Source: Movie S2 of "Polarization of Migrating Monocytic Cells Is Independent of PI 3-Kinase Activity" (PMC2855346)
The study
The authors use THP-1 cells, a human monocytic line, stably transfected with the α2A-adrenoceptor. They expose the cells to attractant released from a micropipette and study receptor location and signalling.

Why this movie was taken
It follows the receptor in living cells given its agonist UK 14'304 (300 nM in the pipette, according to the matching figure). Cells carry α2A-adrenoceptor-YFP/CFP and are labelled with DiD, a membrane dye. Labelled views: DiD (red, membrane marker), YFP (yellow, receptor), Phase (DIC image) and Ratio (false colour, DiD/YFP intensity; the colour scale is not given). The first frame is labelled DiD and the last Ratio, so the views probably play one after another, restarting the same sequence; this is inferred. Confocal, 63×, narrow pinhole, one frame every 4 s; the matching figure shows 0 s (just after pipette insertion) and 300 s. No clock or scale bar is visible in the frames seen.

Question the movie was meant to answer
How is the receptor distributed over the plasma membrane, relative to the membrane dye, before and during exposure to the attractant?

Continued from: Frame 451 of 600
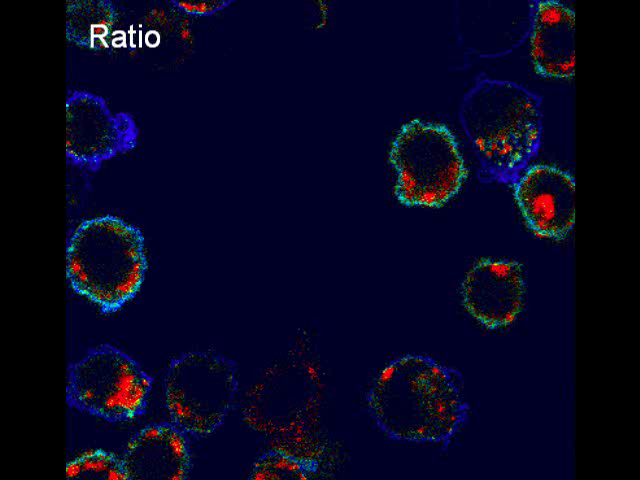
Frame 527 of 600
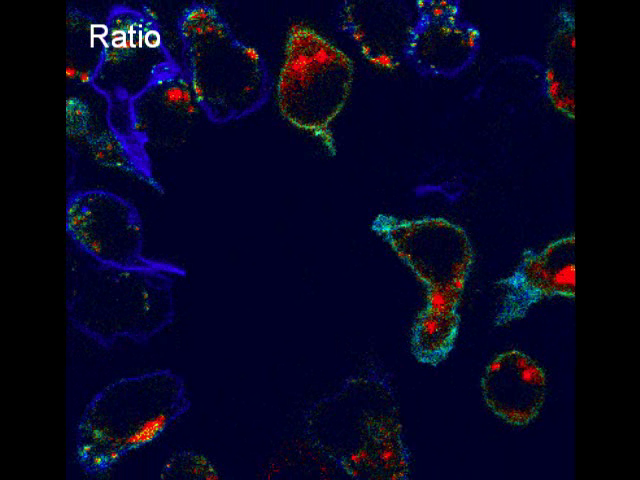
The polarising cells keep the α2A-adrenoceptor all round their surface, and membrane correction leaves no strong, lasting enrichment toward the source in the cells it can test. The left-hand cell lengthens its inner projection with the same low DiD/YFP colour as its rim, but both lie at the bottom of the scale. The separate views give more YFP per DiD in that projection than in the opposite rim, where dye granules lie close by, so this cell is a weak test of uniformity.

Some protrusions do look modestly more receptor-rich than the adjoining body: the central right-hand cell's inner knob, the upper cell's front process (about 1.7 times its rim) and the right-edge cell's ruffle. Dye-rich clusters under the body membrane could raise its ratio by blur, so true enrichment is uncertain. The central cell's lower lobe, away from the inner knob, shifts similarly, arguing for protrusion-associated effects rather than a source-facing cap.

As the left-hand cell's lips close, the ring inside keeps the rim's colour before disappearing, supporting macropinocytosis that carries receptor and membrane in together. The dye-rich clusters stay receptor-poor, so they are not filling visibly with receptor. Signalling downstream of the receptor therefore probably polarises more strongly than receptor position.

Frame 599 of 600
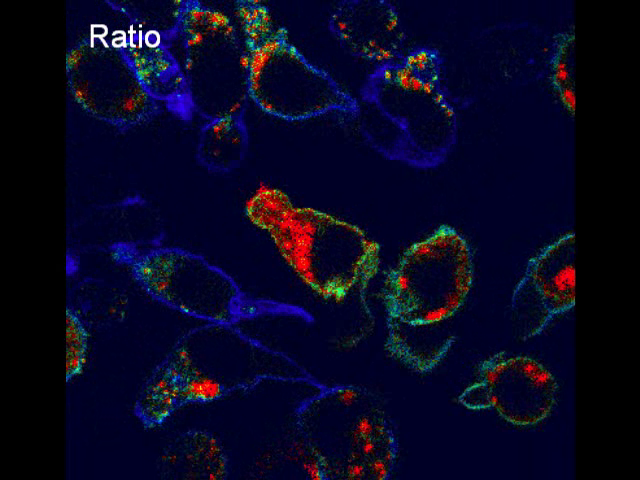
The cells complete their move toward the source with the α2A-adrenoceptor still spread around both front and rear. The upper cell gives the clearest test: as it crawls in, its broad, cluster-free front sheet keeps nearly the same DiD/YFP ratio as its rim, and the rear knob remains receptor-lined while dye-rich clusters pack behind the nucleus. A receptor-rich patch at that rear appears only while the trailing neighbour touches it and disappears on separation, so it was probably the neighbour's membrane.

The central cell's lower knob becomes relatively receptor-rich as it contracts, but this fades. The lamella then spreading from that end and the later crescent carry roughly 1 to 1.7 times the YFP per DiD of the cell's rim, depending on which stretch of rim is compared. The small cell's new loop is also modestly receptor-richer, about 1.4 times its body rim. Dye clusters may blur into both rims.

Small enrichments thus follow individual protrusions without forming a lasting source-facing cap. In *Dictyostelium*, G-protein activity follows the local agonist concentration while Ras and PIP3 responses become biased toward the high side (PMC8369479). Direction here probably also comes from unequal receptor occupancy amplified downstream, though neither is measured in this movie.

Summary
Α2A-adrenoceptor-bearing THP-1 cells turn a pipette source into directed movement by favouring protrusion on the near side. The four views replay one experiment on the same cells: each holds 75 images taken 4 s apart and shown twice, covering 0:00–4:56.

At 0:00 most cells are rounded or ruffled without a common front. Within about 24 s many lose peripheral ruffles and keep source-facing spikes. They try and withdraw protrusions until about 1 min, and by about 3:20 several crawl inward from different sides. Fronts spread as sheets or prongs, while the upper cell forms a narrow-waisted, uropod-like rear. From about 2:56 the tip moves, by one cell width up to 4:00 and about three more afterwards, and cells bend existing fronts toward it. Responses stay uneven: the small round cell keeps a protrusion raised above the thin section, then replaces it with a tip-facing loop at about 4:40, but hardly translocates.

The receptor lines front and rear throughout. Gi–Gβγ signalling to PI3K and Rac, known from other cells, probably converts unequal receptor occupancy into polarised actin. None of this was measured here, but in companion Movie S3 the PIP3 probe, relative to receptor, is about twice as strong toward the ruffled front as toward the rear at about 4:00.

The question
During exposure, the receptor stays distributed around the plasma membrane, broadly following DiD. YFP rims surround rounded cells (frame 151) and migrating cells, including rear knobs (253, 299). Bright YFP patches mostly match their rim's ratio after correction (451), and the upper cell's front sheet stays close to its rim (527–599). Several other protrusions carry roughly 1 to 1.7 times the YFP per DiD of their rim, including some away from the source, but no lasting source-facing cap forms.

The movie answers this partly. The absence of a strong cap is fairly clear, but the series starts just after pipette insertion, so frame 451 is the earliest state rather than a true unexposed baseline. Dye clusters blur into rims, the colour scale is unspecified, and in the brightest receptor cells both front and rim sit at its bottom, so even a roughly twofold difference could be hidden there.

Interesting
1. Receptor-lined lips close into rings behind active fronts, then shrink or disappear (YFP; the first ring closes at about 1:40 and is a spot by about 2:40; it repeats in Ratio). Macropinocytosis could carry receptor and membrane in together. Fairly confident about uptake, less about its link to agonist. Test with fluorescent dextran, volume imaging, and agonist-free or macropinocytosis-inhibited cells.

2. Cells steer existing fronts when the tip moves, yet the central right-hand cell spreads a lamella mostly downward at about 3:44 while the tip is still two cell widths off to its lower left. Established polarity or cell-autonomous remodelling may compete with gradient sensing. Low to moderate confidence, because the moving tip explains part of the direction. Test by switching a measured gradient in microfluidics while imaging F-actin and a PI3K or Rac reporter.

3. The tapered cell below the tip is bright with DiD but has no receptor rim above background, so it is an accidental control. It already points a looped projection at the source at 0:00 and keeps it without clear advance while receptor-bearing neighbours sprout new spikes. The neighbours' response may therefore need the receptor. This is one cell, soon at the field edge and partly covered, so confidence is low. Test by mixing receptor-negative and receptor-positive cells around one pipette, with a vehicle-filled pipette and an α2A antagonist as controls.

